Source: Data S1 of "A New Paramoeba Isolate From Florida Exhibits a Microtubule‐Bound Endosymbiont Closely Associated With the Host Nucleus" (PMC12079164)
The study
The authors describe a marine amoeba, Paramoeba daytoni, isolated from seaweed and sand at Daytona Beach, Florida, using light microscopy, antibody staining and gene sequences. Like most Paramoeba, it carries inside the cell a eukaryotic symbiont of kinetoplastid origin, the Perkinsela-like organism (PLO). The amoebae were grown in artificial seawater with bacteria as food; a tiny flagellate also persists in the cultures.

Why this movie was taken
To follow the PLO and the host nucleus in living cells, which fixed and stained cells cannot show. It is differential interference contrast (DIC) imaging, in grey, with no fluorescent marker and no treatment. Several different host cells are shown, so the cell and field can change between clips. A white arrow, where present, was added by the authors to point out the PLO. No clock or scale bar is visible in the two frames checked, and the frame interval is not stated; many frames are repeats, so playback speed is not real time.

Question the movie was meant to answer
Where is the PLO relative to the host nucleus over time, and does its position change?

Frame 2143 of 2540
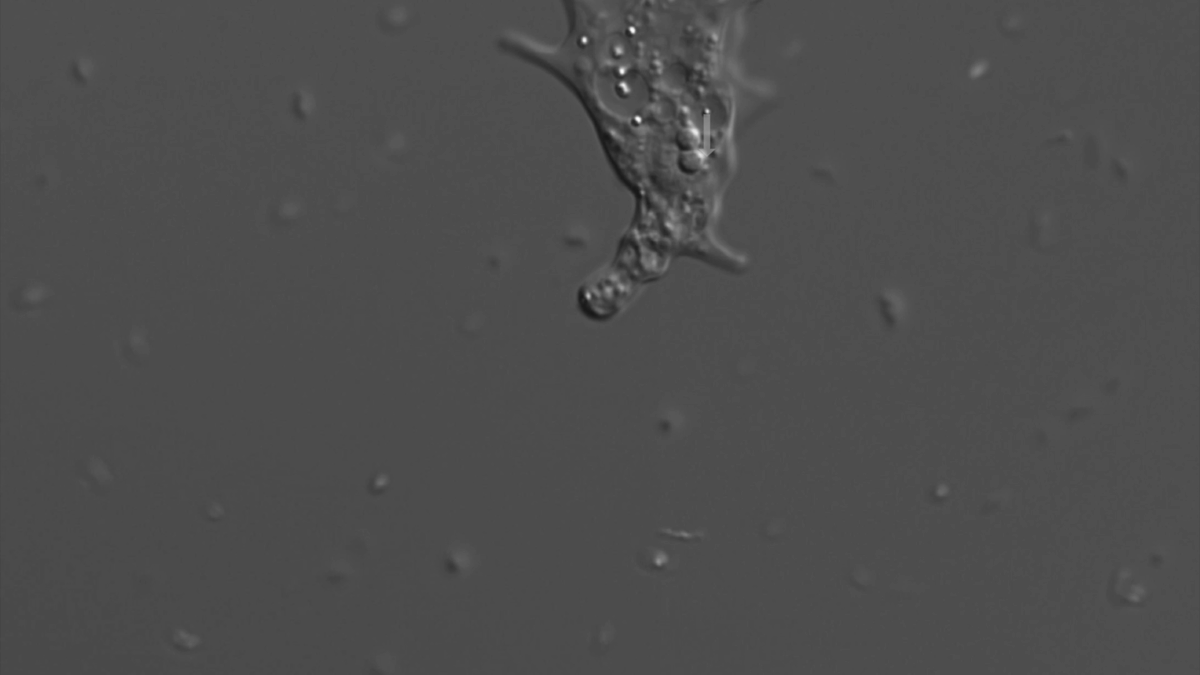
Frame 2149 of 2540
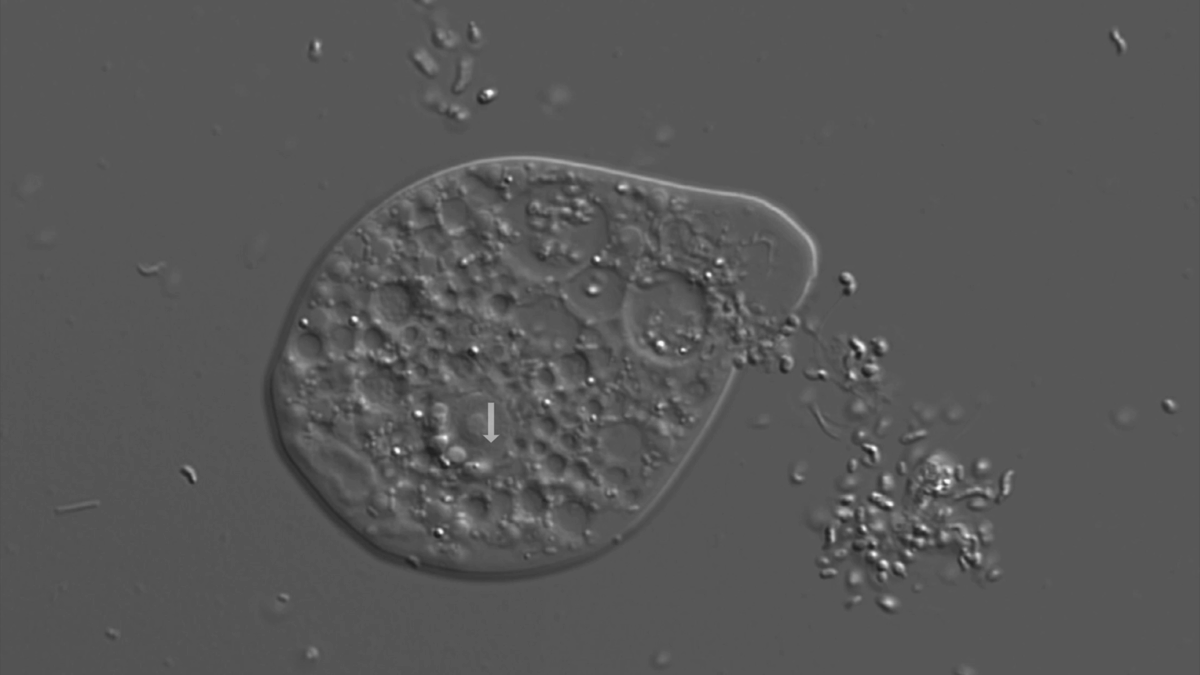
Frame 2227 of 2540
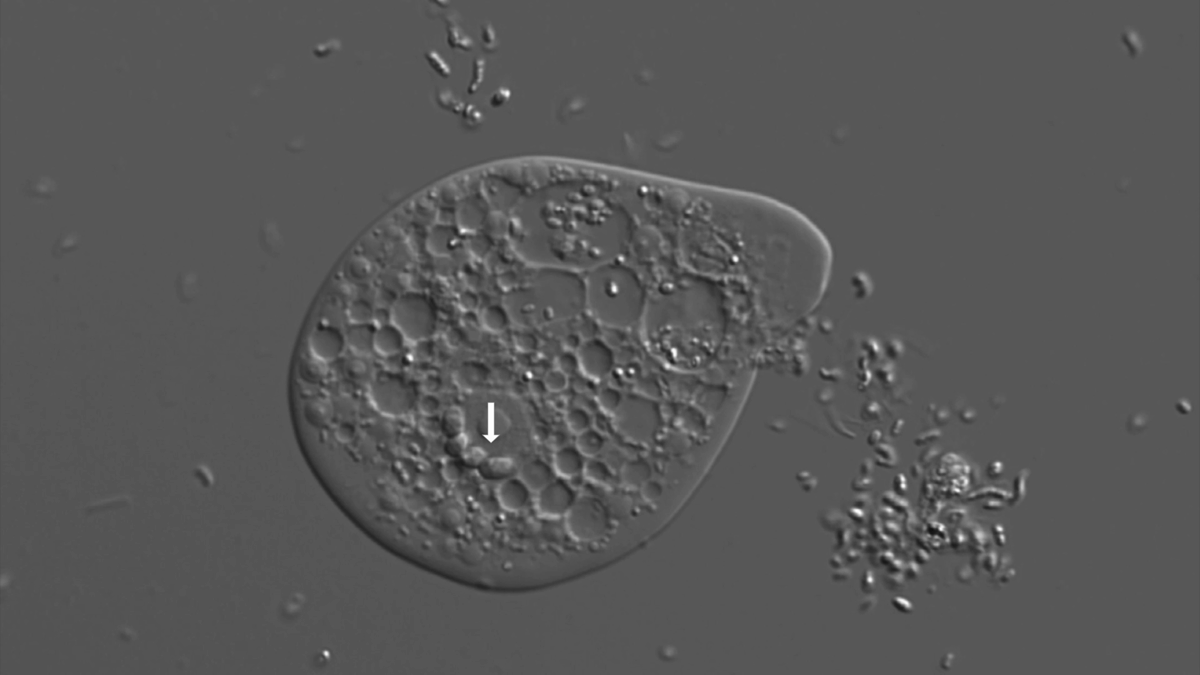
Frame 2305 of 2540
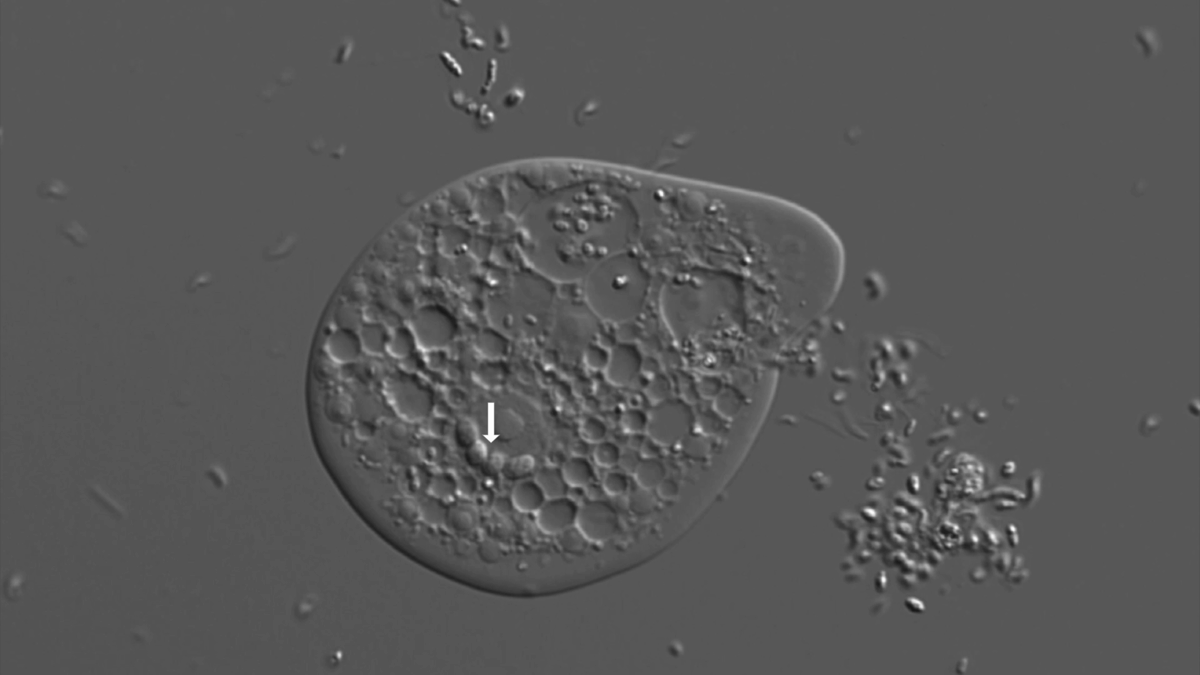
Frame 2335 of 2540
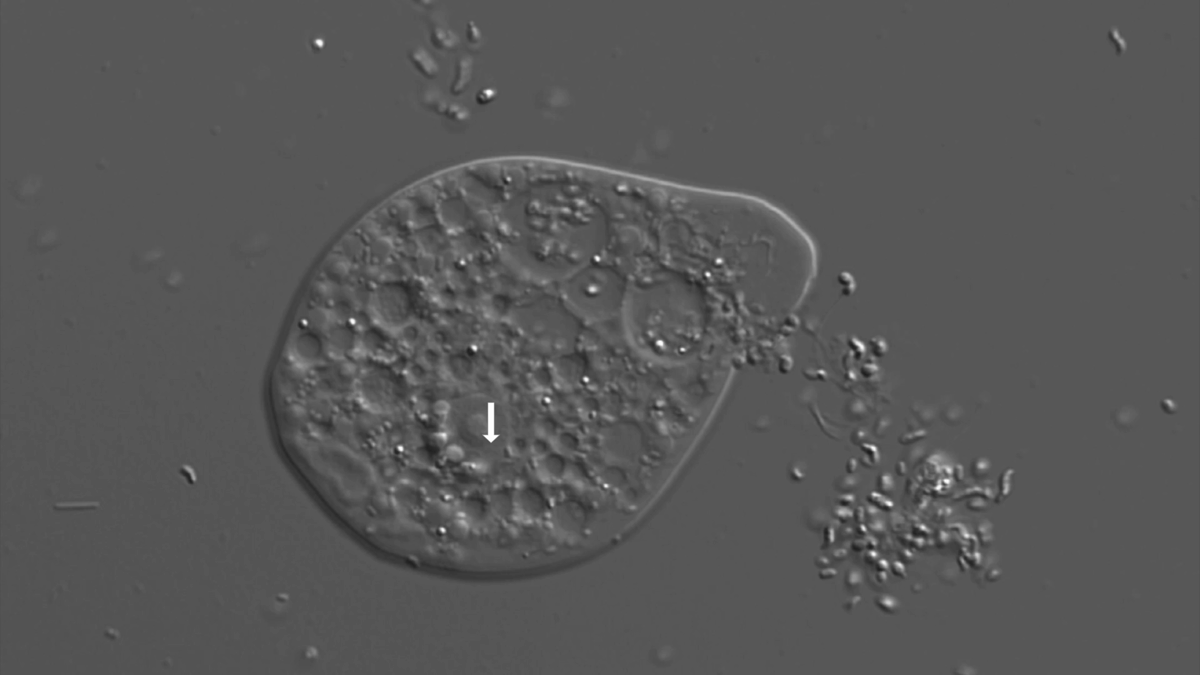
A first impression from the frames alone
About four probable PLOs form an end-to-end curved row on one side of the nucleus. Frames show at least four oval bodies with faint inner contours in a single file along the nuclear edge. They keep their order while loose granules around them rearrange, and the end body is elongated. Earlier work on Paramoeba reports one or more PLOs per host, so the number alone is not new. The notable part is the one-sided, single-file layout. Inference: repeated PLO division along one axis without separation of the daughters, or a shared host pocket or groove that lines them up. Crowding by vacuoles could also do it, and no division is seen.

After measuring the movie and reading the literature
Four symbionts line one side of the nucleus
In one of one four-symbiont amoebae filmed, the four symbionts stay in a curved row along one side of the host nucleus, which the authors already show, arrowed one by one, in a still of what looks like the same cell.

What cannot be tested comes first: the movie has no label, stack, clock or electron microscopy, so neither the identity of each body nor any bridge or pocket can be proved. The row is seen in 1 of 1 filmed cell with four bodies; its cause is untested.

Paramoeba carries a kinetoplastid-derived symbiont, the PLO, against its nucleus. The first reader saw about four in a curved single file on one side of the nucleus, and suggested division without separation or a host pocket.

The observation holds. Four solid bodies, unlike the hollow vacuoles around them, sit against the lower-left nuclear edge through the clip. Re-seeded tracking keeps their order, with neighbour distances of 26.5±2.0, 20.7±1.0 and 27.1±0.6 px and 66.6±1.7 px end to end. Control pairs in the same cell vary more (median SD 2.5-3.3 px), but 10-28% are as steady, so persistence alone does not prove a link. Hand-picked centres give an arc of 94-100 degrees that rocks by roughly 10-15 degrees. Defocused frames show the same four and no others. The 'elongated' end body is about 3 um by an inferred scale, an ordinary PLO length. Footage after frame 2341 is a replay. Two other clips show PLO pairs staying together.

I favour adhesion of each PLO to the nucleus and its neighbours. The authors' stains show rings that connect tangentially and PLOs never fully separated, though one stained cell shows a cluster, not a file. Unfinished division remains a real rival: nothing divides, but the third and fourth bodies keep the steadiest distance, and the gap I first thought opened between them is not supported. A shared membrane pocket is less likely from a related strain's electron micrograph. Slow mixing or crowding may contribute.

The finding is already in the paper. Figure 2C arrows four PLOs in an arc on one side of the nucleus, in what looks like the same cell, and calls four the maximum. The text reports nuclear contact, non-separation and restricted oscillation. Related species have one to six PLOs.

What is left is small: the measured persistence, and a hint that the row keeps its span while lying 50-65 degrees further round in the still, which rests on hand picks and matching by eye. Tubulin stacks or serial-section electron microscopy of cells with three or four PLOs would test for bridges.

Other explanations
1. Incomplete separation after repeated PLO division along one axis (about 25%). For: contact; 'never fully separated' in fixed cells; P3-P4 distance is the steadiest of all (27.1±0.6 px). Against: no division or constriction seen; P4 has ordinary length. DIC cannot exclude thin bridges.

2. Passive: slow mixing or crowding by vacuoles (about 12%). For: a minority of control pairs are equally steady; vacuoles abut P4. Against: most control pairs vary more; paired PLOs stay together in less vacuolated cells.

3. Shared host pocket or groove (about 5%). For: pit-like marks on the nucleus cited from older work. Against: EM of another strain is captioned as a single membrane separating Perkinsela from host cytoplasm; not tested in P. daytoni. A simple groove is not excluded.

4. Some bodies are vacuoles, or the row is one optical section (under 5%). Against: a check, and four arrowed PLOs in Fig 2C. No label in the movie.

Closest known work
PMC12079164 (source, opened) is nearest: same count, species, apparently same cell and same one-sided arc in Fig 2C. Left as new: only the measured persistence of order, spacing and roughly 100-degree span over one clip.

PMC10037839 (opened passages, P. perurans): 1-3 parasomes seen, 1-6 reported for these genera, always in close contact with the nucleus; no single file in passages read.
PMC4669381 (opened one passage): EM of strain GillNOR1/I, single separating membrane; no multi-PLO layout there.
PMC5601477 (opened passages): genomes; nothing on layout there.
Dykova 2003, Perkins and Castagna 1971 and Volkova 2019 were seen only as cited.

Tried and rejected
Second showing as a repeat: replayed footage. P4 as a dividing cell: ordinary length, not supported. First P3 track: drifted, replaced by a check. A gap opening at P3-P4: withdrawn, centre distance steady. Unique stability of the row: rejected, some control pairs equal it. One-plane illusion: not supported. Sector texture: confounded. Searches for PLO number, division, ultrastructure and rows gave no paper on single-file PLOs; classic papers lie outside the open collection.

